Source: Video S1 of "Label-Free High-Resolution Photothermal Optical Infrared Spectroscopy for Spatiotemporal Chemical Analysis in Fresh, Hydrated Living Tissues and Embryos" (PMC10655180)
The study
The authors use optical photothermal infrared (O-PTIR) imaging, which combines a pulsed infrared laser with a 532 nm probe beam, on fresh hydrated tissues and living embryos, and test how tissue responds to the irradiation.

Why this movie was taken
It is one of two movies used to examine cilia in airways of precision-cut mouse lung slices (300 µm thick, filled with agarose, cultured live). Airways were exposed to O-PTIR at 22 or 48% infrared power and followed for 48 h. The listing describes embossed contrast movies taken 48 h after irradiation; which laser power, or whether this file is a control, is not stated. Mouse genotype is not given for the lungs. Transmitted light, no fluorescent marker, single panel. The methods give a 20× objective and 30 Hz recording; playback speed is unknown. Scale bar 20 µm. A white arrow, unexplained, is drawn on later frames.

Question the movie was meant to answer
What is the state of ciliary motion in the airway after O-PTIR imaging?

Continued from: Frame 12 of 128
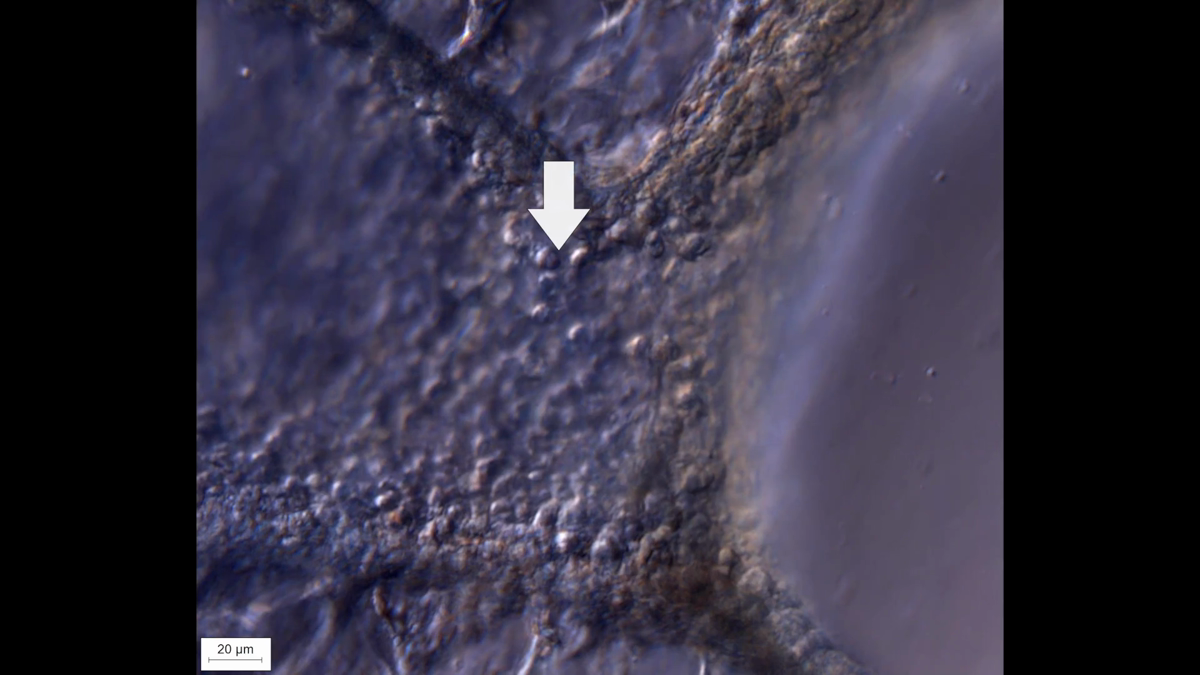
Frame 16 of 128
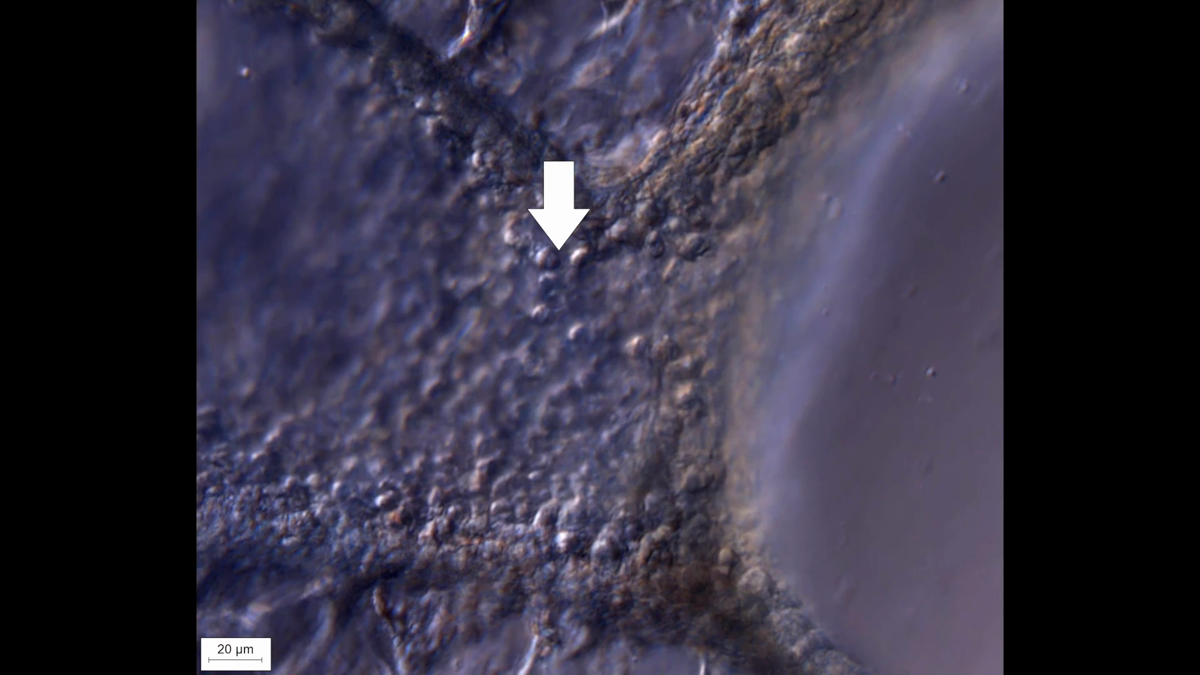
Ciliary-type flicker continues below the arrow, where the gap between the trailing cells, the cells bordering it and the left-hand cell at the arrow's tip repeatedly change shading. Spots along the foot of the carpet do the same. The surrounding carpet, the fibres and the walls remain still. The arrow has finished fading in, and the activity carries on beyond its outline, so the graphic is not its cause.

The activity has now recurred over about half a second if the frames are consecutive at 30 Hz. Camera exposure limits what can be seen of each stroke: if each frame integrates light for much of its 33 ms, a cilium beating 10 to 20 times per second would smear into a faint haze. The visible flicker may therefore understate the true sweep, and other cells may beat too fast or too far out of focus to show.

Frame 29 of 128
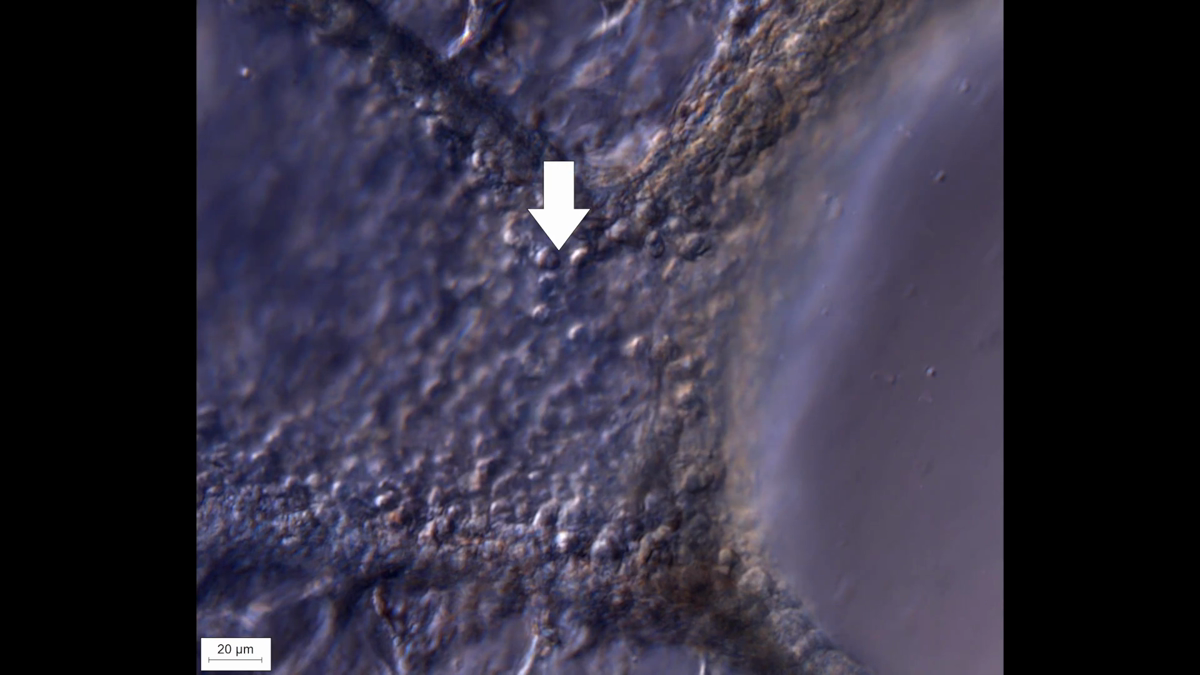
The airway lining shows sustained, local activity. The trailing cells below the arrow, the large rounded cell near the dark strand, a patch of the carpet and spots along its foot flicker throughout, while all of them stay attached.

One site along the foot of the carpet, well away from the arrow, brightens and dims at a steady interval of five to six frames, or about five and a half times per second if recorded and saved at 30 Hz. A steady period is hard to explain by camera noise or by random trembling of a loose cell, and is the clearest sign of beating cilia so far. The cells at the arrow are less regular, perhaps because several ciliary tufts overlap there or because faster beats are undersampled. Sustained beating implies that some cells still supply ATP to working axonemes.

Nearly 1 s has now passed. The quiet carpet between these sites may bear club cells, out-of-focus cilia or cilia that have stopped.

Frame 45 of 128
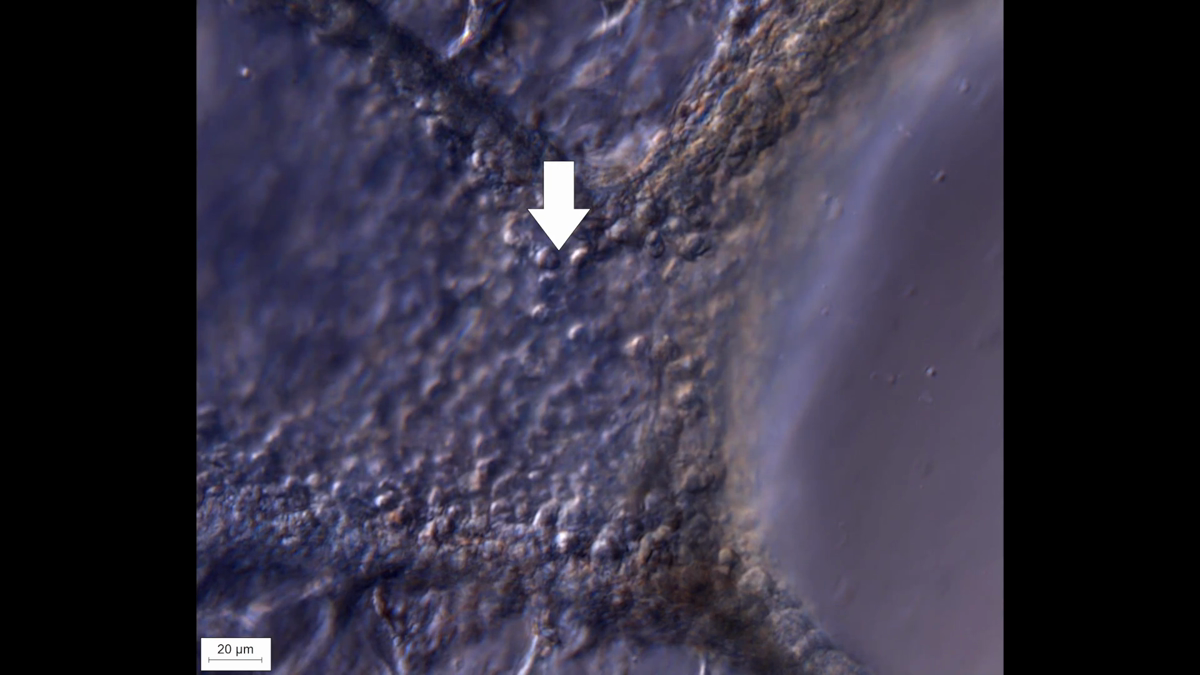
Beating-like flicker continues in the airway lining. It is strongest in the trailing cells below the arrow and in the large rounded cell near the dark strand, while the regular site along the foot of the carpet keeps its rhythm of five to six frames per cycle. The dark, finely textured tissue beside the smooth space also varies, but far more weakly and without a clear rhythm.

If frames are consecutive at 30 Hz, about 1.5 s has now passed. The walls do not narrow or shift, so any airway smooth muscle here is not shortening measurably. That is unsurprising, because in other lung-slice work agonist-driven airway narrowing usually takes seconds to minutes. Quiet walls beside active spots show that the flicker is not muscle tugging on the tissue, which leaves motion at the epithelial surface as the better source.

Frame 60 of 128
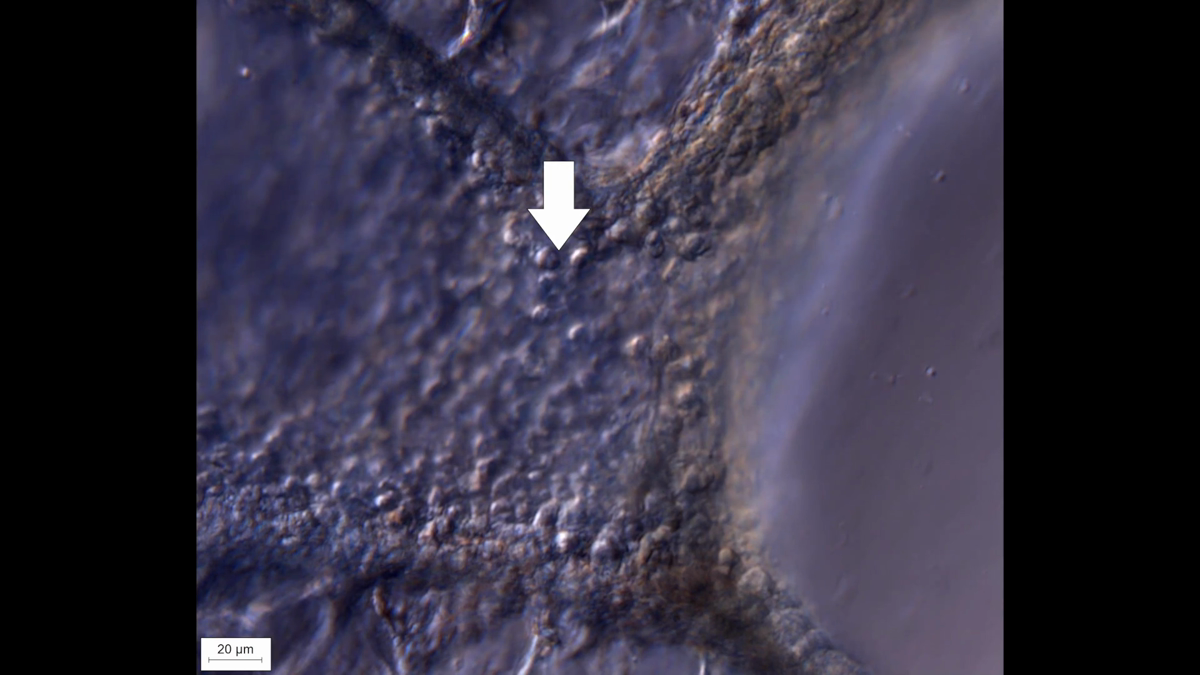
The epithelium keeps beating-like activity at its established sites. The gap and bright cells of the trailing row, the large rounded cell near the dark strand, a patch in the carpet and spots along its foot flicker over stationary cell bodies. The steady site along the foot continues at five to six frames per cycle. Another, nearer the middle of the foot, cycles about every four frames, or roughly seven times per second if recorded at 30 Hz.

Different rates in different cells argue against a shared vibration of the stage or lamp, which would drive every sharp edge together. Ciliated cells differ in rate because each sets its own beat through local ATP, calcium and cyclic nucleotides.

The dark, finely streaked tissue beside the smooth space varies weakly and without a clear rhythm. Overlapping out-of-focus cilia could produce this, as could tissue trembling passively, so that patch remains unresolved while the activity at the arrow is clear.

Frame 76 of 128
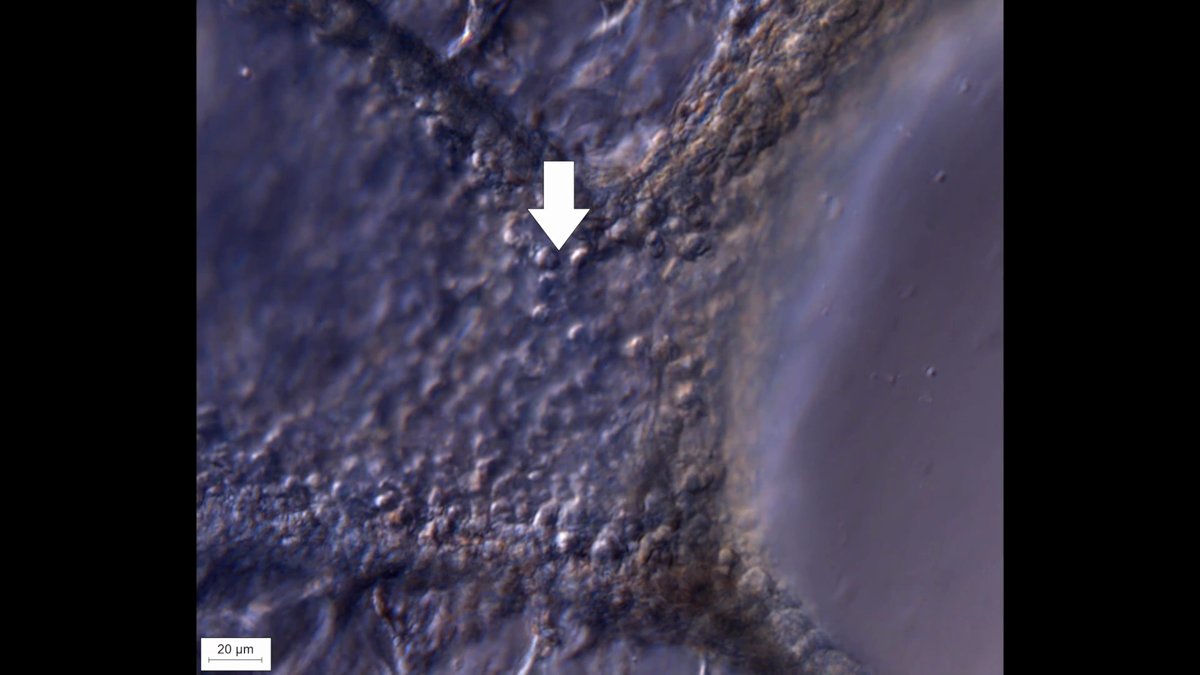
The trailing cells below the arrow, both cells at its tip and several spots along the foot of the carpet continue to flicker while keeping their places. Their activity shows no sign of fading, so these cells sustain movement under observation.

The dark, streaked tissue beside the smooth space varies more weakly, without a clear rhythm. Its scale helps identify it. One thin dark strand rising from the patch runs for tens of micrometres by the scale bar, several times the length of a mouse airway cilium, so it is more likely a matrix fibre, a tissue fold or a strand of mucus. The patch is also wider than a single apex, so one dense ciliary tuft is unlikely, although several ciliated cells overlapping in depth could contribute. The strand stays in place, as an anchored fibre would, but mucus held by gel or attached tissue could also stay still.

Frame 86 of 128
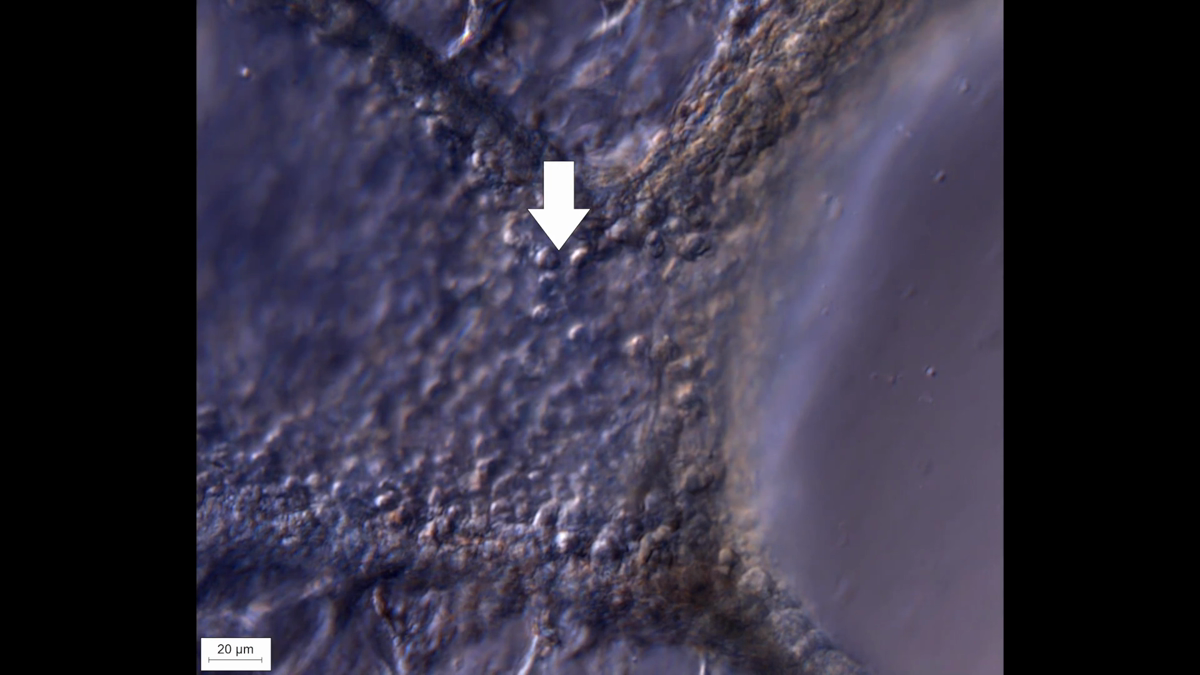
The ciliary-type flicker persists in the trailing row, the large rounded cell and spots along the foot of the carpet, over stationary cell bodies. About 2.8 s has now passed if frames are consecutive at 30 Hz, so these sites have kept moving for what would be many beats.

The specks in the smooth space behave differently. They jitter by less than 0.1 µm and show no steady transport. Free particles 1 to 3 µm across in watery fluid should wander by roughly 1 to 1.5 µm along each axis over this time. Their stillness therefore suggests that they are held in agarose gel or stuck to a surface, and they cannot report ciliary flow.

The contrast between held specks and flickering cells matters for function. Cilia can beat without clearing anything if gel or trapped mucus blocks the fluid above them. The movie supports motion of the cilia, but not mucus transport.

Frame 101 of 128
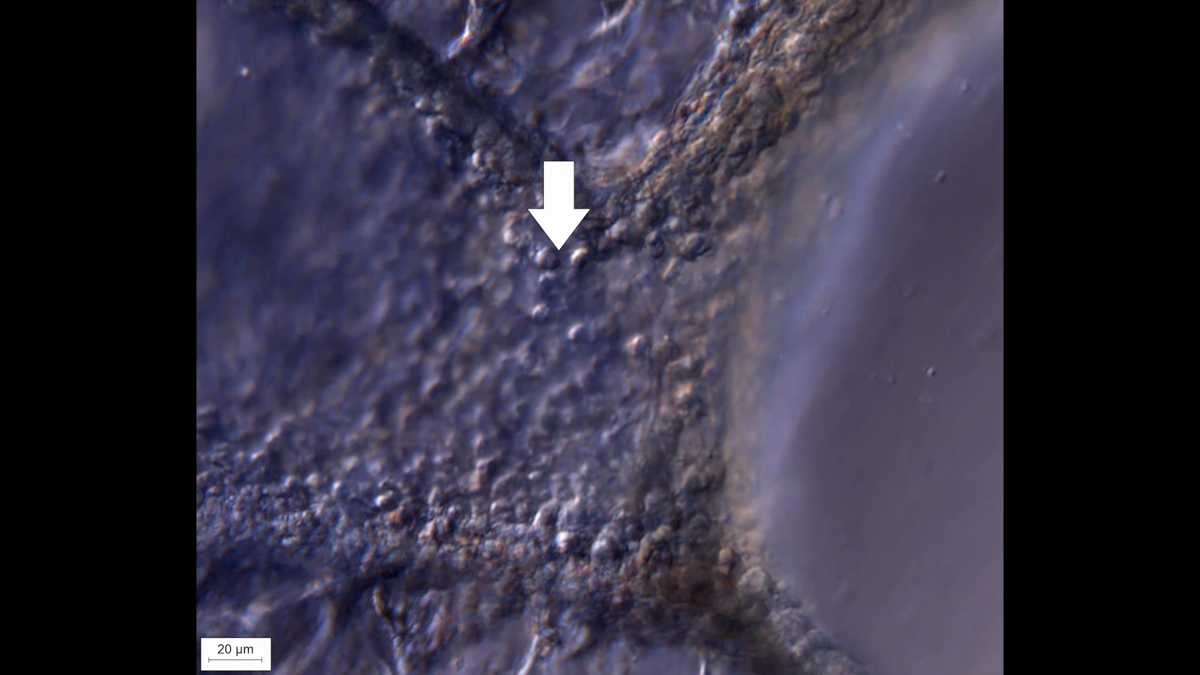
The epithelium remains active at its established sites: the trailing cells below the arrow, the large rounded cell, a patch in the carpet and spots along the foot all flicker, and their cell bodies keep their contacts.

About 3.3 s has now passed if frames are consecutive at 30 Hz. Neighbouring ciliated cells often coordinate through the fluid they move, so a dense active field might show shading travelling across several apices as a metachronal wave. No broad travelling band is evident. Two nearby cells of the trailing row tend to brighten together, while the gap between them follows its own course. Such partial coupling could arise through fluid or through direct contact. The active sites are scattered and separated by quiet carpet, which may leave too few neighbours to form a wave, as sparse ciliation or patchy focus would. Lack of a wave therefore limits the case for coordinated transport, without weakening the case for beating.

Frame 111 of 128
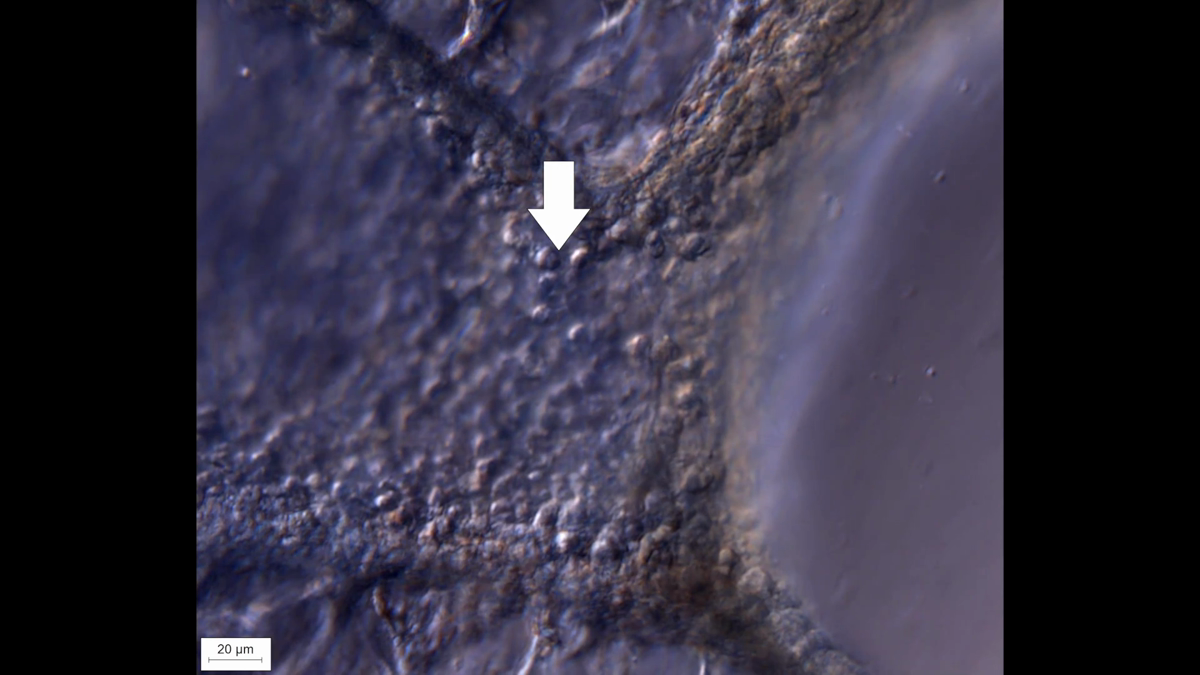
The trailing cells below the arrow and the spots along the foot of the carpet keep flickering, and the large rounded cell near the dark strand adds a visible wobble. In other airway preparations, active cilia often jostle loosely attached cells, debris or mucus that touches them, so movement can reveal beating even when the cilia are too fine to resolve.

The large cell fits that picture: its bright edge shifts irregularly by a fraction of a micrometre, without a steady rhythm or lasting displacement. It may be rocked by neighbouring cilia, or its own cilia may beat with mixed timing. The dark strand, by contrast, barely changes, as expected of something anchored or out of reach.

After about 3.7 s, if frames are consecutive at 30 Hz, ciliary motion on some cells is well supported. Without a matched control or the laser power, it cannot be said whether the active fraction or beat rate differs from that of unexposed airway.

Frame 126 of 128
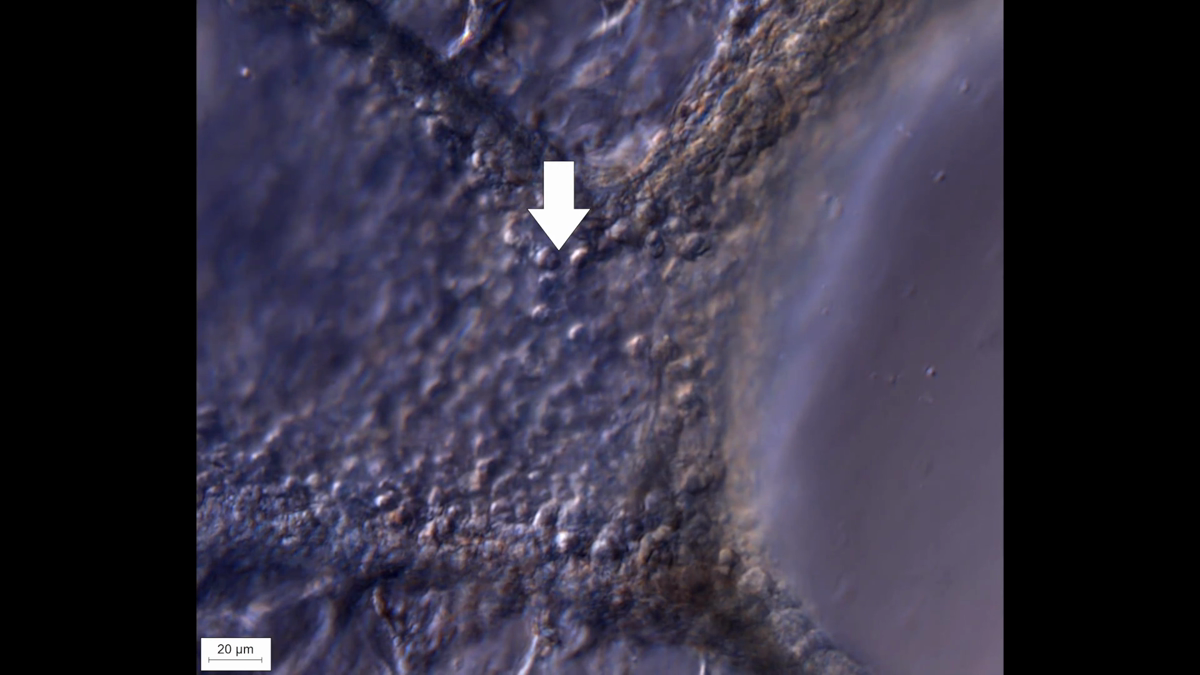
Flicker continues at the same epithelial sites, with the cells of the trailing row, the large rounded cell and a spot at the foot of the carpet most active. The specks in the smooth space and the fibres between the walls stay put.

By this point, about 4.2 s into the movie if frames are consecutive at 30 Hz, the lining is attached, largely continuous and locally motile. Repeated change confined to particular cells is the better test of ciliary beating, since widely spaced frames cannot follow individual strokes, and here that test is met. At least some cells therefore probably retain functional axonemes and an ATP supply. The quiet cells cannot be classed as damaged: many should be club cells, and others may bear cilia out of focus.

Stimulation with extracellular ATP, which speeds beating in other airway preparations, could show whether the active cells can respond. A matched control would be needed to assess any effect of O-PTIR.

